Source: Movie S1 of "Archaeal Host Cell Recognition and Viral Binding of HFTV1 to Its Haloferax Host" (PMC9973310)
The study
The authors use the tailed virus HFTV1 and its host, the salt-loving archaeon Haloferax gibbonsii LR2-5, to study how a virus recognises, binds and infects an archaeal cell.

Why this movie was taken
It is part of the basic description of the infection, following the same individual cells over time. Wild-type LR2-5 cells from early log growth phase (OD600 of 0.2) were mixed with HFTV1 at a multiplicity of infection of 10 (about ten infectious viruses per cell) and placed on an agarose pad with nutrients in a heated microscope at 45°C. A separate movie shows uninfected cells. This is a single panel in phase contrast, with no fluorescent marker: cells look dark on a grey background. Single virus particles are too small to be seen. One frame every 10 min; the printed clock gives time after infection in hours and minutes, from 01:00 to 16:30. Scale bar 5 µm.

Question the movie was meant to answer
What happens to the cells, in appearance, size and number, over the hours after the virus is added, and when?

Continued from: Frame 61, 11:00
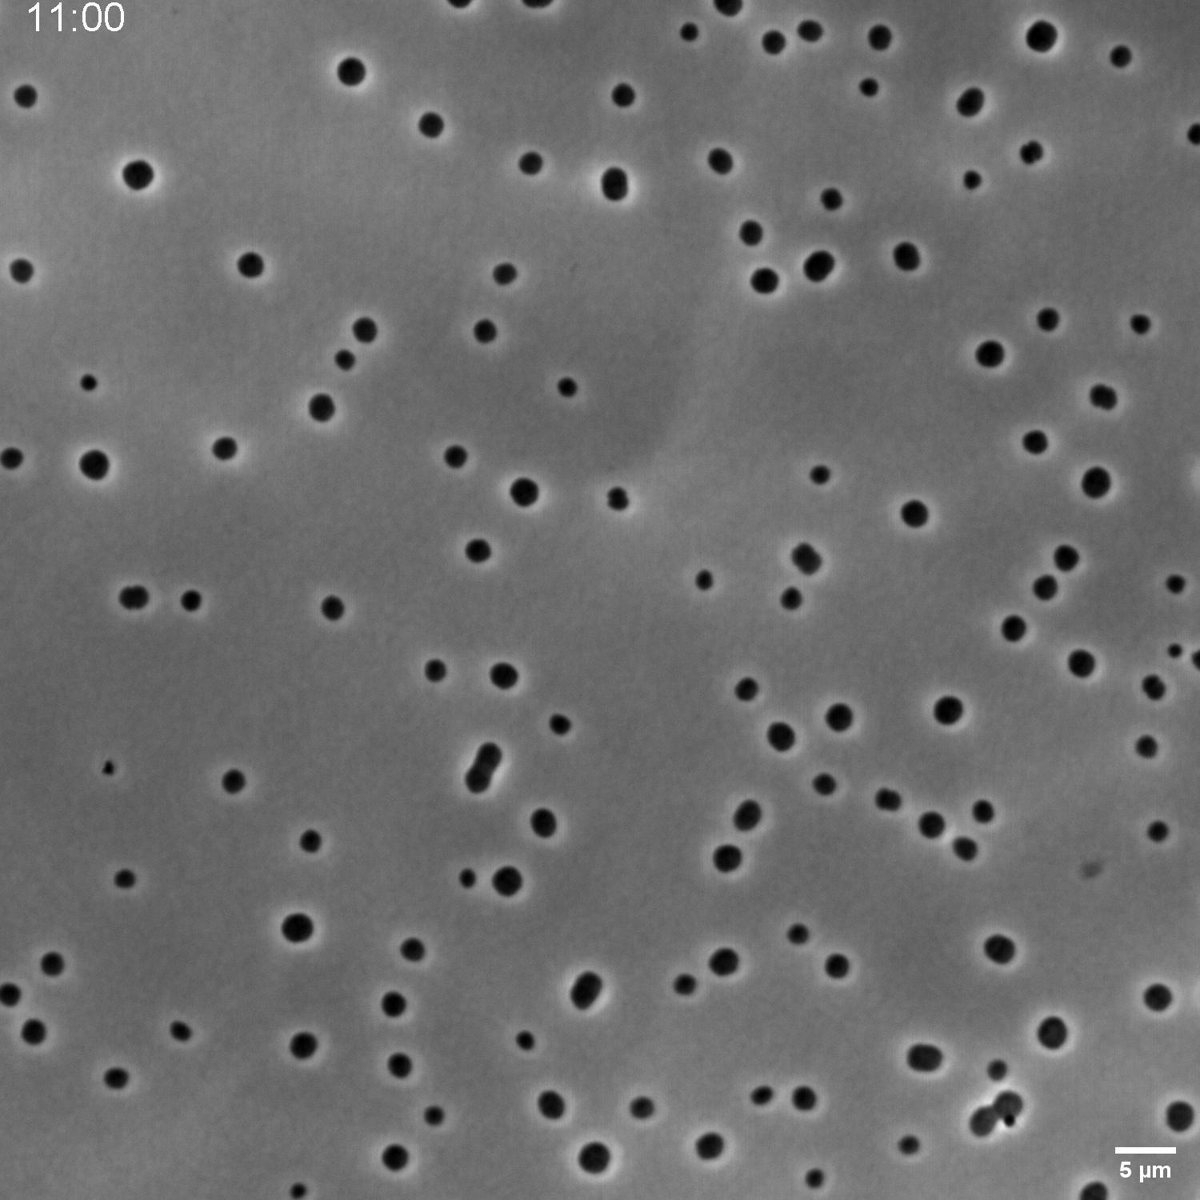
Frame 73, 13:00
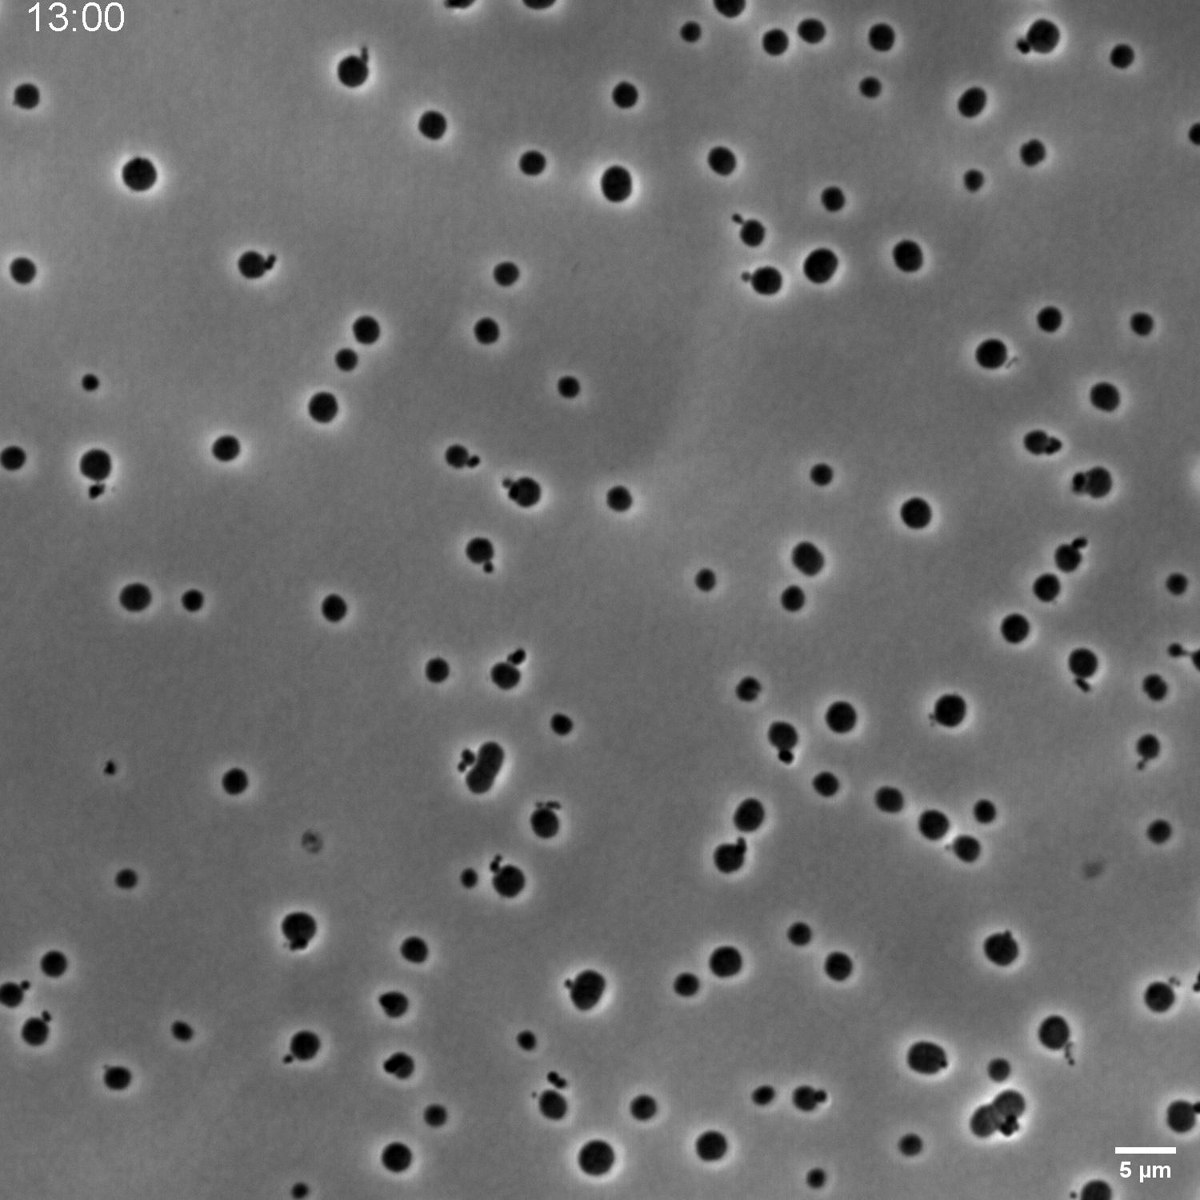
The infected cells' envelopes are now giving way locally, and one cell has lysed. From about 11:20, one cell after another joins the grey pair in pushing out small dark knobs, beads or ragged threads, usually from one spot. Roughly a third of cells carry them by 13:00. Each outgrowth appears within about 20 minutes and then mostly stays attached while the cell body remains dark, so the cell has not emptied. Probably the S-layer gives way at a weak point and membrane-wrapped cytoplasm bulges through. Most outgrowths are roughly 0.5–1 µm wide, far larger than the 50–150 nm vesicles of healthy *H. volcanii* (PMC10927574), and uninfected cells on their pad show none at this stage. Infection is therefore the likely cause, through a viral lysis factor or a weakened envelope.

The cells that bleb first are those that had grown most, about 2.4-fold in area between 02:00 and 11:00, so outgrowth may need a well-advanced infection or a strongly stretched envelope.

A slow-growing cell in the lower left turns from dark to a pale ghost between 12:40 and 12:50, releasing its dense contents abruptly with no outgrowth visible beforehand. The staggered timing suggests that cells reach late infection at different times.

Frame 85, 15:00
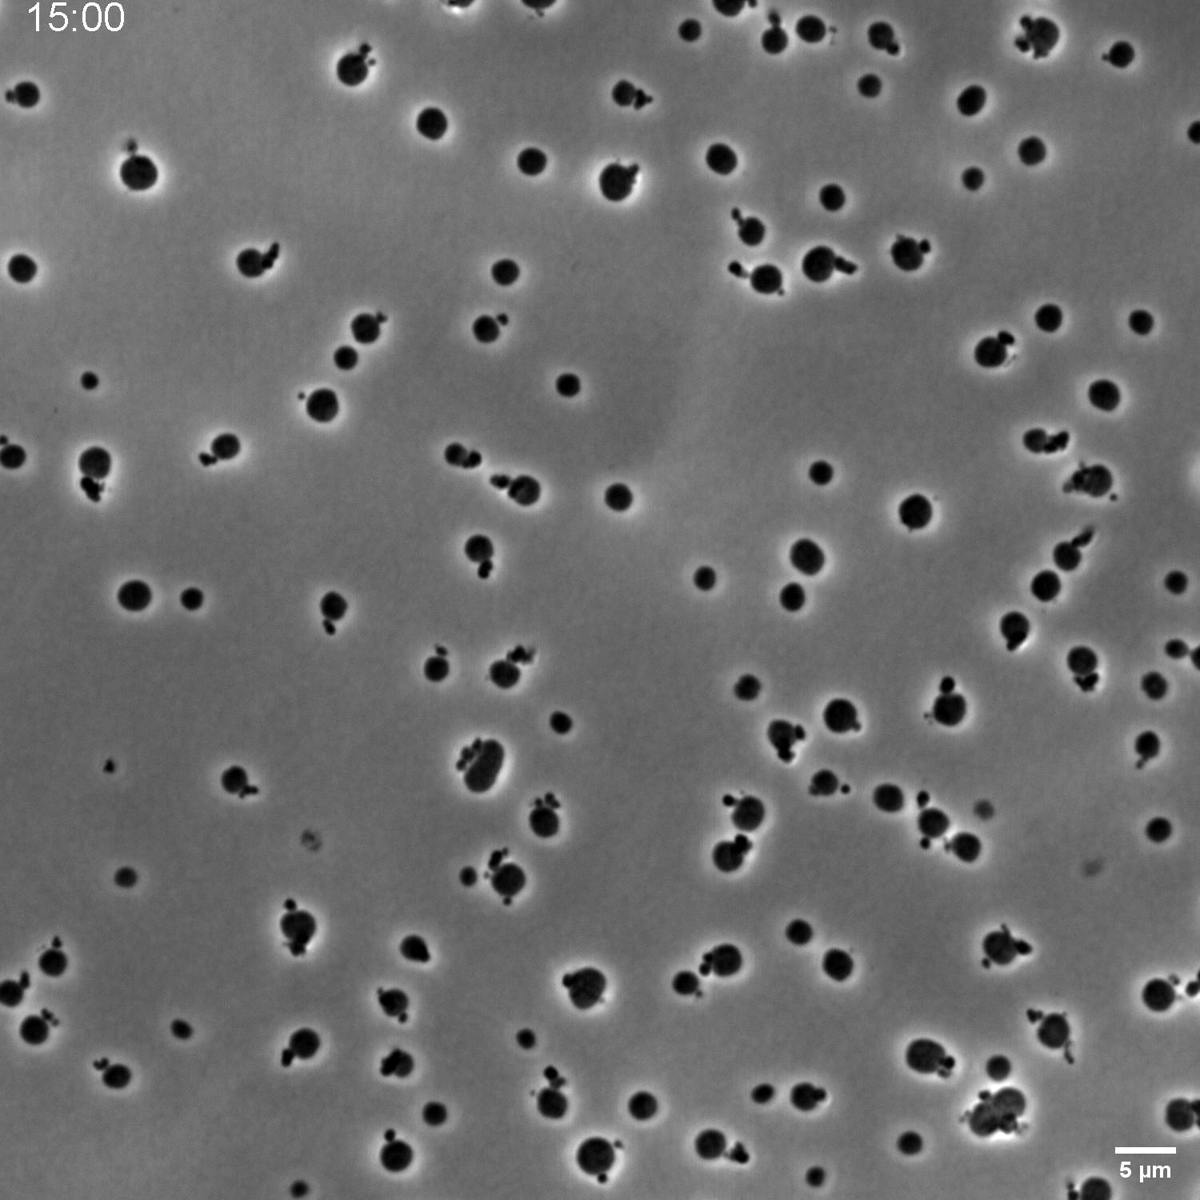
The infected cells' envelopes keep giving way, and outgrowths now mark well over half the population. Smooth cells put out their first knob at different times throughout the interval, while several that already had one open a second or third site; one large cell in the lower right gains three. Many older outgrowths go on lengthening or branching. This fits a surface layer weakening at more points while membrane still encloses the escaping cytoplasm, since most bodies stay dark. One short thread becomes a bead apparently separate from its cell, so some material may pinch off.

Lysis remains rare: one rather small cell near the row of touching cells on the right is dark at 14:00 and pale grey by 14:10. Like the earlier ghost, it grew slowly and showed no outgrowth first, so blebbing is probably not a required step before emptying. Most cells that are still smooth are small ones that have grown little, perhaps at an earlier stage of infection. Uninfected cells at these times are still dividing in smooth-edged colonies, without outgrowths, so nutrient pads alone do not cause the blebbing. The upper chain's neck has almost filled in, and cell number still does not rise. Whether outgrowths release virions cannot be seen here.

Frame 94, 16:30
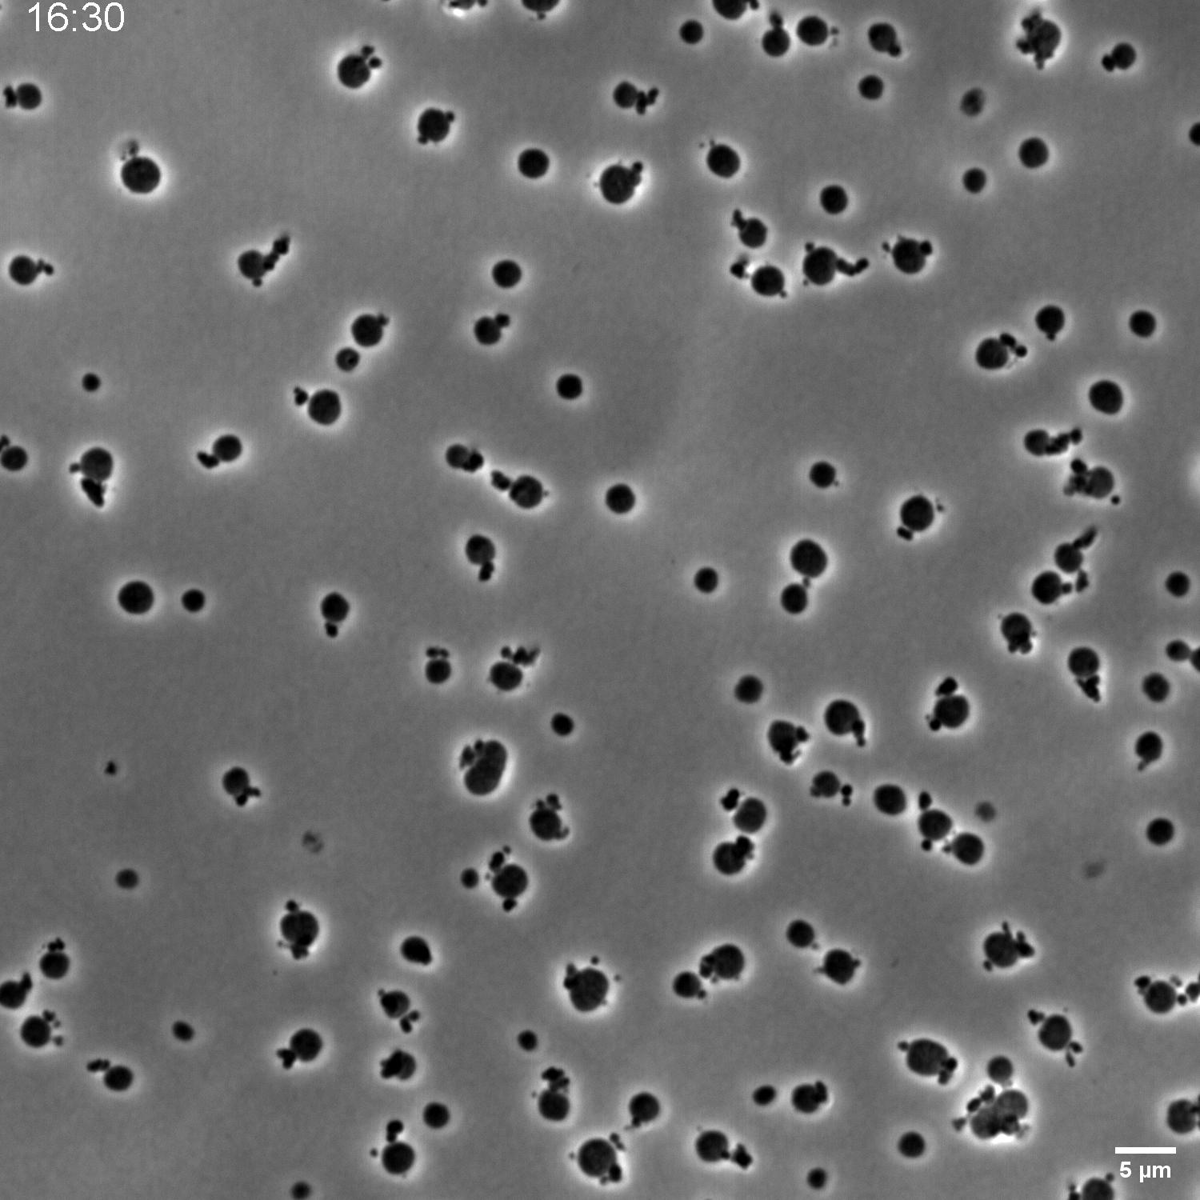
The infected cells keep breaching their envelopes locally, yet most hold their contents to the end. Several cells that were smooth at 15:00, including large ones, put out their first knobs, some from two sites, while older outgrowths lengthen into bead chains or branch; about 70% of cells now carry them. Growth at existing sites alongside new ones suggests surface-layer damage that spreads and is not repaired. The cells still smooth had grown only about 1.6-fold in area between 02:00 and 11:00, against 2.3–2.4-fold in cells that bleb, so slow growth goes with staying smooth.

A medium-sized oval near the upper right is dark at 15:00 and a grey, shrunken ghost by 15:10. It is the third cell to empty without an outgrowth, so lysis is not confined to small cells. A small cell in the upper left abruptly develops a paler interior with one dark spot at 15:20, perhaps partial loss of contents.

Over 16.5 hours, then, infection goes with no increase in number, a large gain in size (typical diameter from 1.3 to about 2.5 µm), waists that open and close, then blebbing after about 11 hours and rare lysis. Uninfected cells instead divide into large colonies without outgrowths. Dark cells need not be viable, and virion release remains unseen.

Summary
*Haloferax gibbonsii* cells keep their dense cytoplasm behind one membrane and an S-layer, so in phase contrast an intact cell is dark. From 01:00 the infected cells stayed sealed and enlarged as single bodies, slowly at first and then by about 20–25% in area every two hours. A typical cell went from 1.3 µm across at 01:00 to 1.9 µm at 11:00 and 2.2 µm at 13:00, while a few barely grew. A minority formed waists, at staggered times, but none separated. The first waists were deepest around 06:00 and filled in by 09:00; later ones filled between 09:00 and the end. Growth thus continued without an increase in number, which suggests that infection blocks the completion of division more than envelope synthesis.

The first outgrowth appeared at 10:40–10:50. From about 11:20 outgrowths spread to a third of the cells by 13:00, well over half by 15:00 and about 70% by 16:30. They probably mark local S-layer failure with membrane still enclosing the escaping cytoplasm. Three cells emptied to ghosts, each within ten minutes, just before 12:50, 14:10 and 15:10.

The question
The movie answers this for appearance, size and number, with times as above, and the uninfected movie helps with the cause. Isolated uninfected cells also start slowly and mostly stay single until about 07:00 to 08:00, so the early lack of division is partly a pad lag. They then grow much faster (about 4.3-fold in area from 02:00 to 09:00, against 1.7-fold here), divide into large colonies and form no outgrowths. Reduced growth, failed division and blebbing therefore go with infection, although that pad is a separate preparation in which many cells began in clusters. Lysis within this window is rare and later than the 5 to 6 h reported in liquid culture (PMC12542753). The movie cannot show virus binding, replication or release, how many cells were infected, or whether dark cells remain viable.

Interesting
1. Waists open and then close, usually over several hours. Even a cell at the far left sharply cleft at 09:00 is one oval by 13:00. The virus may destabilise the division ring. The reversal is clear, but its cause is uncertain. In one chain, two cells that were apart at 01:00 end in a single outline, so fusion is also possible. Image tagged FtsZ with a membrane dye, and photobleach cytoplasmic GFP in one lobe to test whether lobes are connected.

2. Outgrowths start at discrete sites, mostly on the cells that had grown most: about 2.3–2.4-fold in area from 02:00 to 11:00, against 1.6-fold in cells that stayed smooth. They could reflect a stretched S-layer or a viral exit route. Cryo-electron tomography, with labelled S-layer and viral DNA, would show what they contain.

3. Three cells emptied with no earlier outgrowth seen, and all three had grown less than most. There may be two fates, perhaps set by infection dose or cell state, but three cells are weak evidence. Track many cells at several multiplicities with a viral-gene reporter and a permeability dye.

